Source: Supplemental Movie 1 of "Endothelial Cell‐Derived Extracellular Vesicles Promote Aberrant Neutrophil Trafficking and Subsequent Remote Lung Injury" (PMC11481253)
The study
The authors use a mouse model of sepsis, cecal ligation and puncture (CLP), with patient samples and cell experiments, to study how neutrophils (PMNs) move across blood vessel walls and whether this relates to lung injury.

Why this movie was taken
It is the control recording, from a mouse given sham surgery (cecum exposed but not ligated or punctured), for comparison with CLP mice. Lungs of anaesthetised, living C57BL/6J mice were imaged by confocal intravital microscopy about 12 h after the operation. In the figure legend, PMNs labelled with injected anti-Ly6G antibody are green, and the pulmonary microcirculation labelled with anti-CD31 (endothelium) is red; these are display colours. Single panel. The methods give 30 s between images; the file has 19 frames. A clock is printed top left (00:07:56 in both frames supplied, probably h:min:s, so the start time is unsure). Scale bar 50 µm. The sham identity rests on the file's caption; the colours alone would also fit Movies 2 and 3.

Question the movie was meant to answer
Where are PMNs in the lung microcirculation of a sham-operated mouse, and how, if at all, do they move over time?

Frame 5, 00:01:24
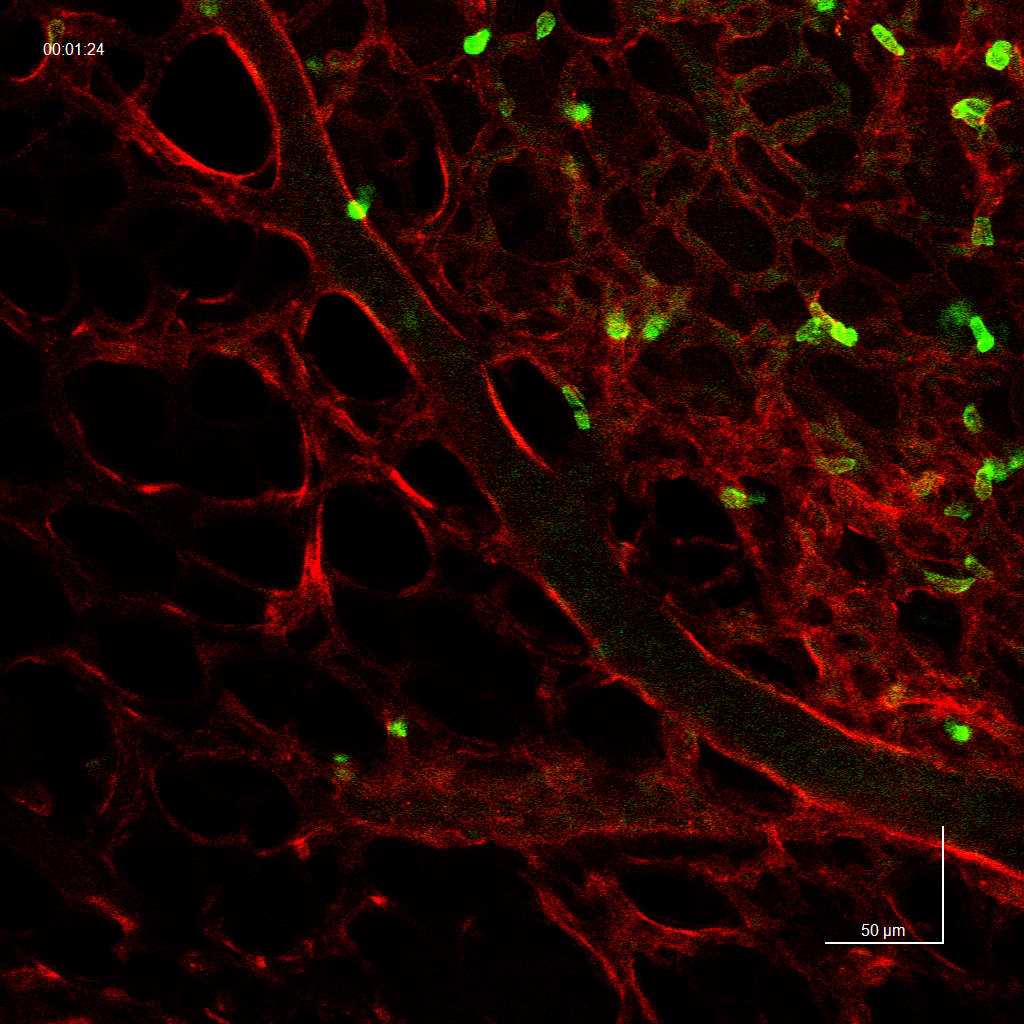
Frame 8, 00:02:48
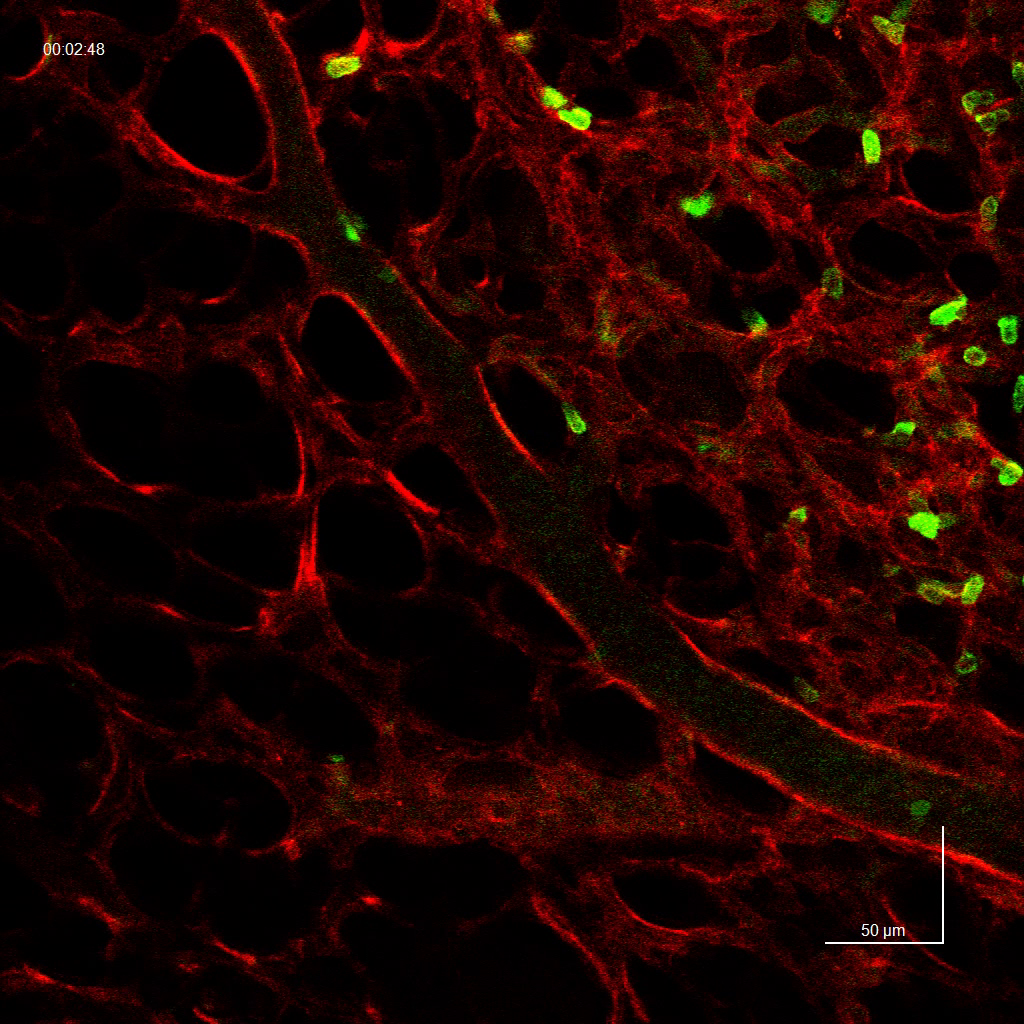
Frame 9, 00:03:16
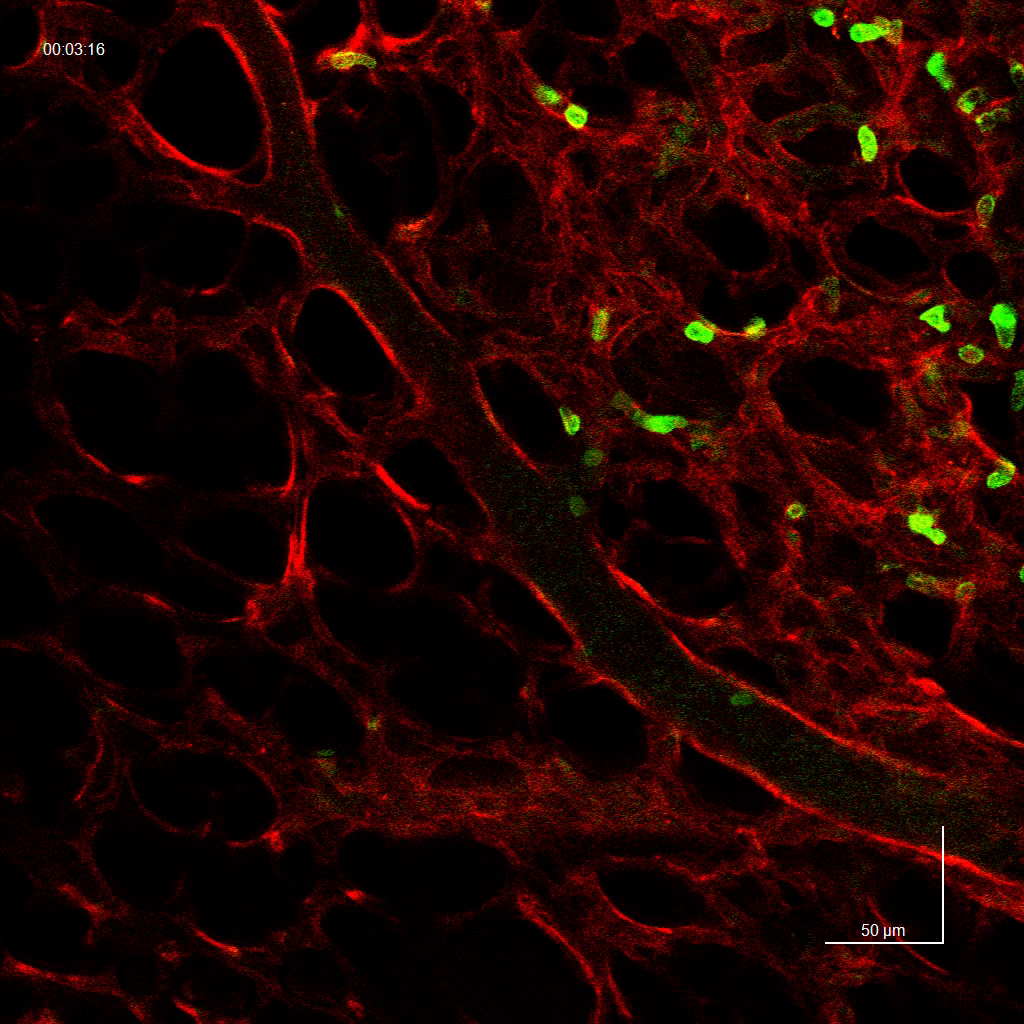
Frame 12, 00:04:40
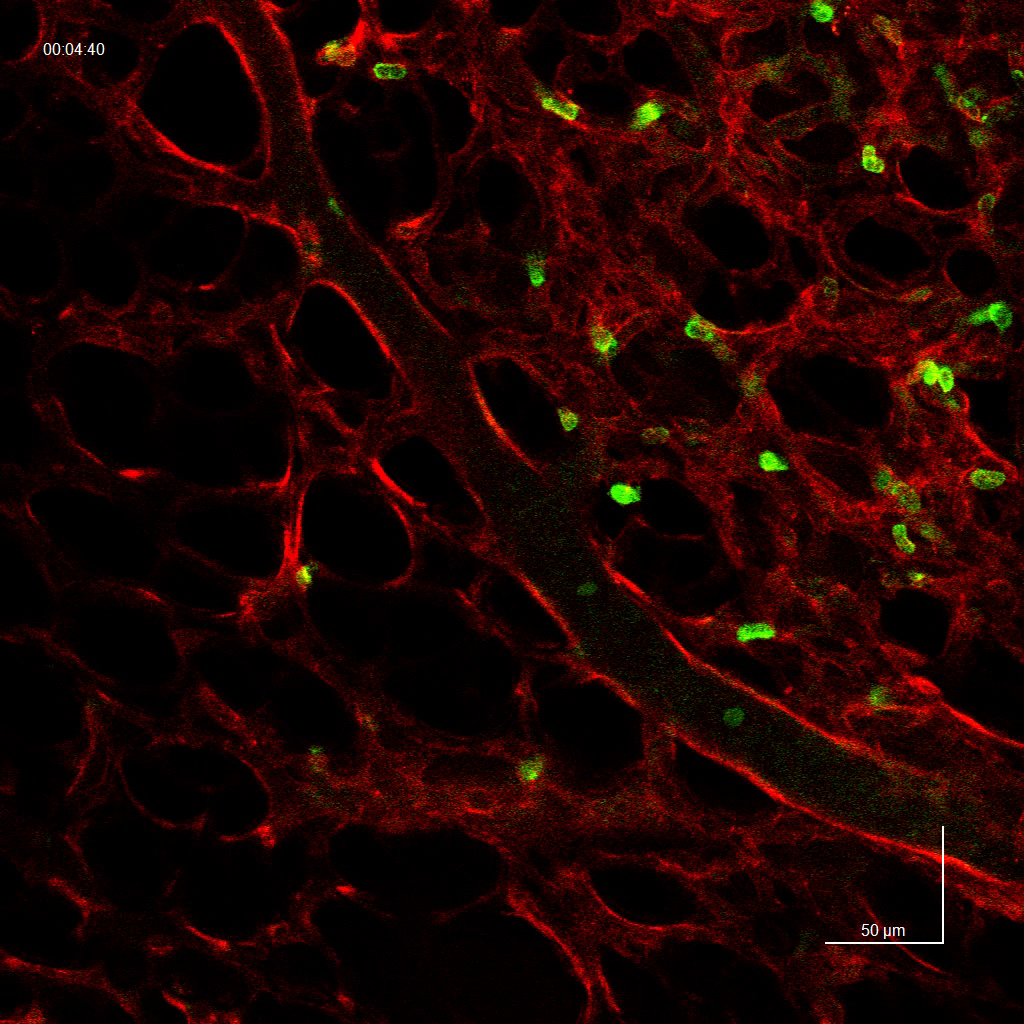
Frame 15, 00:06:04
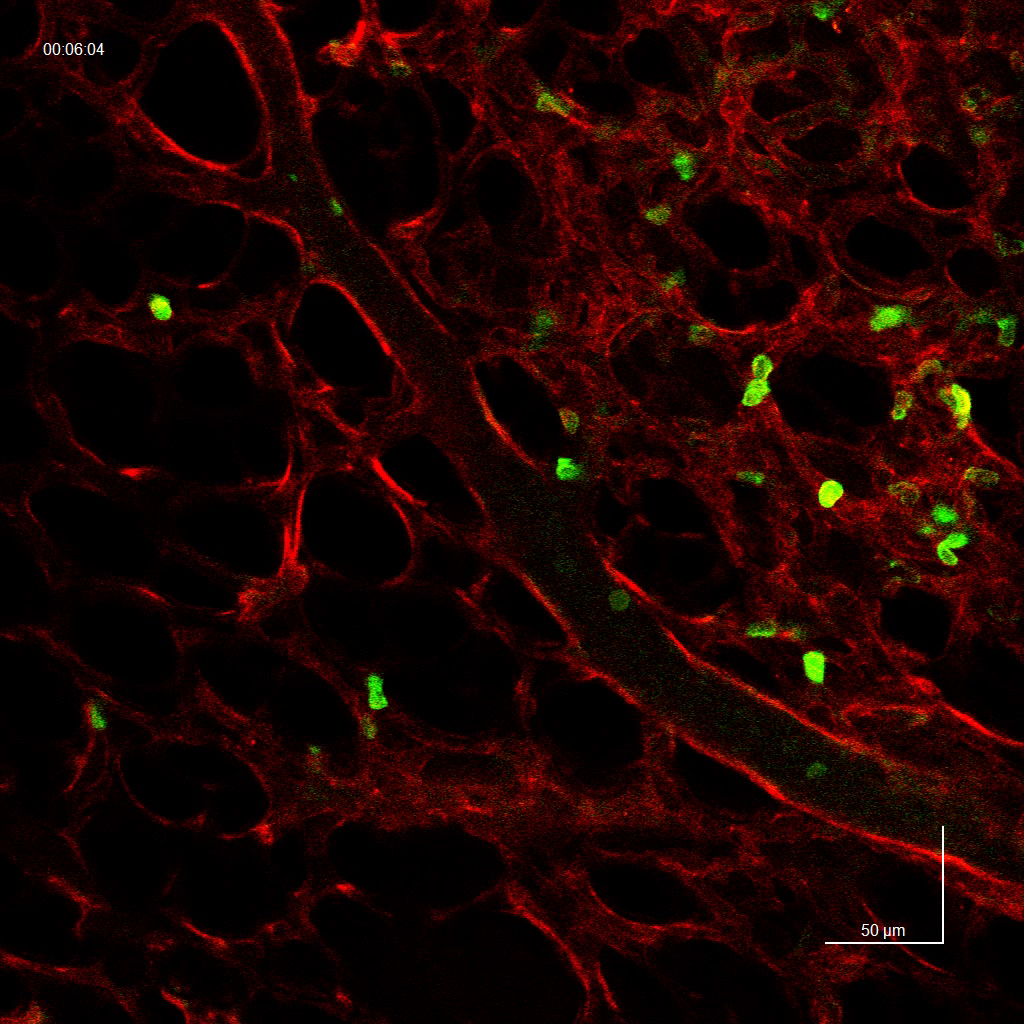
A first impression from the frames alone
A small patch of large-vessel wall keeps catching PMNs, before and after a Ly6G-positive speck is left there. Seen: a PMN appears at this wall patch at 00:00:56 and holds until about 00:02:48. A speck remains from 00:03:16, a bright round PMN sits there for one image at 00:04:12, a blurred cluster lies beside it at 00:05:08, and the signal is brighter and longer again at 00:06:32 before it is gone. Inference: this may be a locally adhesive patch, or the fragment left by the first PMN may help capture the next ones. Established: crawling or detaching neutrophils can leave membrane fragments or tethers on endothelium. The notes treat the speck as a remnant; its possible role as a landing site in a sham animal is not explained. One cell moving in and out of the optical plane would also fit.

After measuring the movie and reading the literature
Neutrophil signal lingers at one vessel-wall spot
In a control mouse lung, one spot on a large vessel's wall carried neutrophil signal in 13 images in a row, with one clear brief brightening that may be a second neutrophil, but the movie cannot show that the spot, or any fragment left on it, captures neutrophils.

What cannot be tested comes first. With one movie, one focal plane and an image every 28 s, I cannot tell a mostly out-of-focus neutrophil from a fragment, nor compare landings at specks with landings on bare wall.

What is seen is solid. A neutrophil comes to rest on the large vessel's wall below its upper branch at 00:00:56, and neutrophil signal is there in 13 of 13 images until 00:06:32: a saturated cell, a small speck, a sharp round cell for one image, the speck again, a larger bright streak, then nothing. On about 750 µm of wall it is the longest-occupied site, but others exist.

A series of catches is not seen. The spot is never empty in between. The blurred object of frame 13 lies about 11 µm away in the lumen and looks like a moving cell. That leaves one clear possible arrival, frame 11, and one doubtful, frame 16. Frame 11 is not a focus effect: the vessel pattern matches its neighbour and 20 other matched objects show a median ratio of 0.85 while the patch rises 14.7-fold. Yet 3 of those 20 also at least doubled, so single-image jumps happen elsewhere.

The nature of the speck is open. An intact cell mostly out of plane, about 45%, fits its appearance as the plane changes, its 10.7-fold growth when 0 of 7 other objects doubled, and its sudden loss. Against this, the same plane change did not clip other cells: median ratio 1.0, only 1 of 8 below 0.2. The first cell's body was already downstream with a tail at the patch, and a nub persists beside the frame-11 cell. I therefore raise a remnant to about 25%.

In a septic mouse (Movie 3), one wall spot held a neutrophil, was at background for 4 of 4 images with steady focus, and then held one again. That is one clear case of re-use without a visible remnant, so a remnant is not needed. Movie 2 gave no clear repeat. A simulated chance hit is 1.4-3.9%, but the site was chosen after the fact.

The figures I opened (2, 3, 5), the text passages and the supplement legends do not report this; supplementary images could not be displayed. The nearest opened papers already show a first neutrophil favouring a second, and re-used sites, in inflamed endothelium. What remains is one ambiguous spot in one sham mouse; cause and mechanism are untested.

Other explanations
1. Membrane remnant or tether left by the first PMN (about 25%, raised; role in capture about 3%). For: downstream body and tail at frame 8; elongated speck; nub at frame 11; plane-change test. Against: 10.7-fold growth before loss; bare wall is re-used in Movie 3.
2. Locally adhesive patch (about 20%). For: longest occupancy; simulated chance that a uniform brief stop falls within 5 µm is 1.4% for one stop, 3.9% for three. Against: site picked after the fact; stops are not uniform along a wall; no seen vacancy; 1 clear arrival.
3. Another cell or other cause, including a new small contact at frame 9 (about 10%).
Frame 13 cluster: half-bright, multi-lobed, about 11 µm off. Lumen discs peak at 51-60 against saturated resident cells, which suggests averaged scans, so I read it as a moving cell (inference).
Noise, drift or repeated frames: rejected; background 2-6 against peaks of 94-253, position stable after registration.

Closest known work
Nearest: PMC10407253 (opened by passages). A first adherent neutrophil raises endothelial filopodia and secondary neutrophil adhesion on TNF-treated cultured endothelium. Same: one cell may favour the next. Differs: inflamed culture, endothelial mechanism, no fragment.
PMC6456621 (opened by passages): hotspots in stimulated cremaster vessels, at least three neutrophils per site, one or two sites per 100 µm. Same: site re-use. Differs: crossing of the wall, inflamed vessels.
PMC4928115, PMC8230032 (abstracts only): tethers and slings of rolling neutrophils.
Left as new: only one long-occupied spot in a sham lung vessel, with possible re-use. Searches for neutrophil-derived structures returned no matching primary report, which is not evidence of absence.

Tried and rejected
Refocusing as the cause of frames 11 and 16: not supported, though 1 of 22 other objects also rose twofold at 15-16. Frame 13 as a catch: rejected, about 11 µm off. Patch as the only occupied wall site: rejected by the kymograph, which recovers visible cells elsewhere. A first run of the object-matching control counted clock digits as cells; I masked the clock and use a check. Frame 1 closely resembles frame 19 and lies outside the finding. Movies 4-7 not opened: other treatments; their figures were viewed.

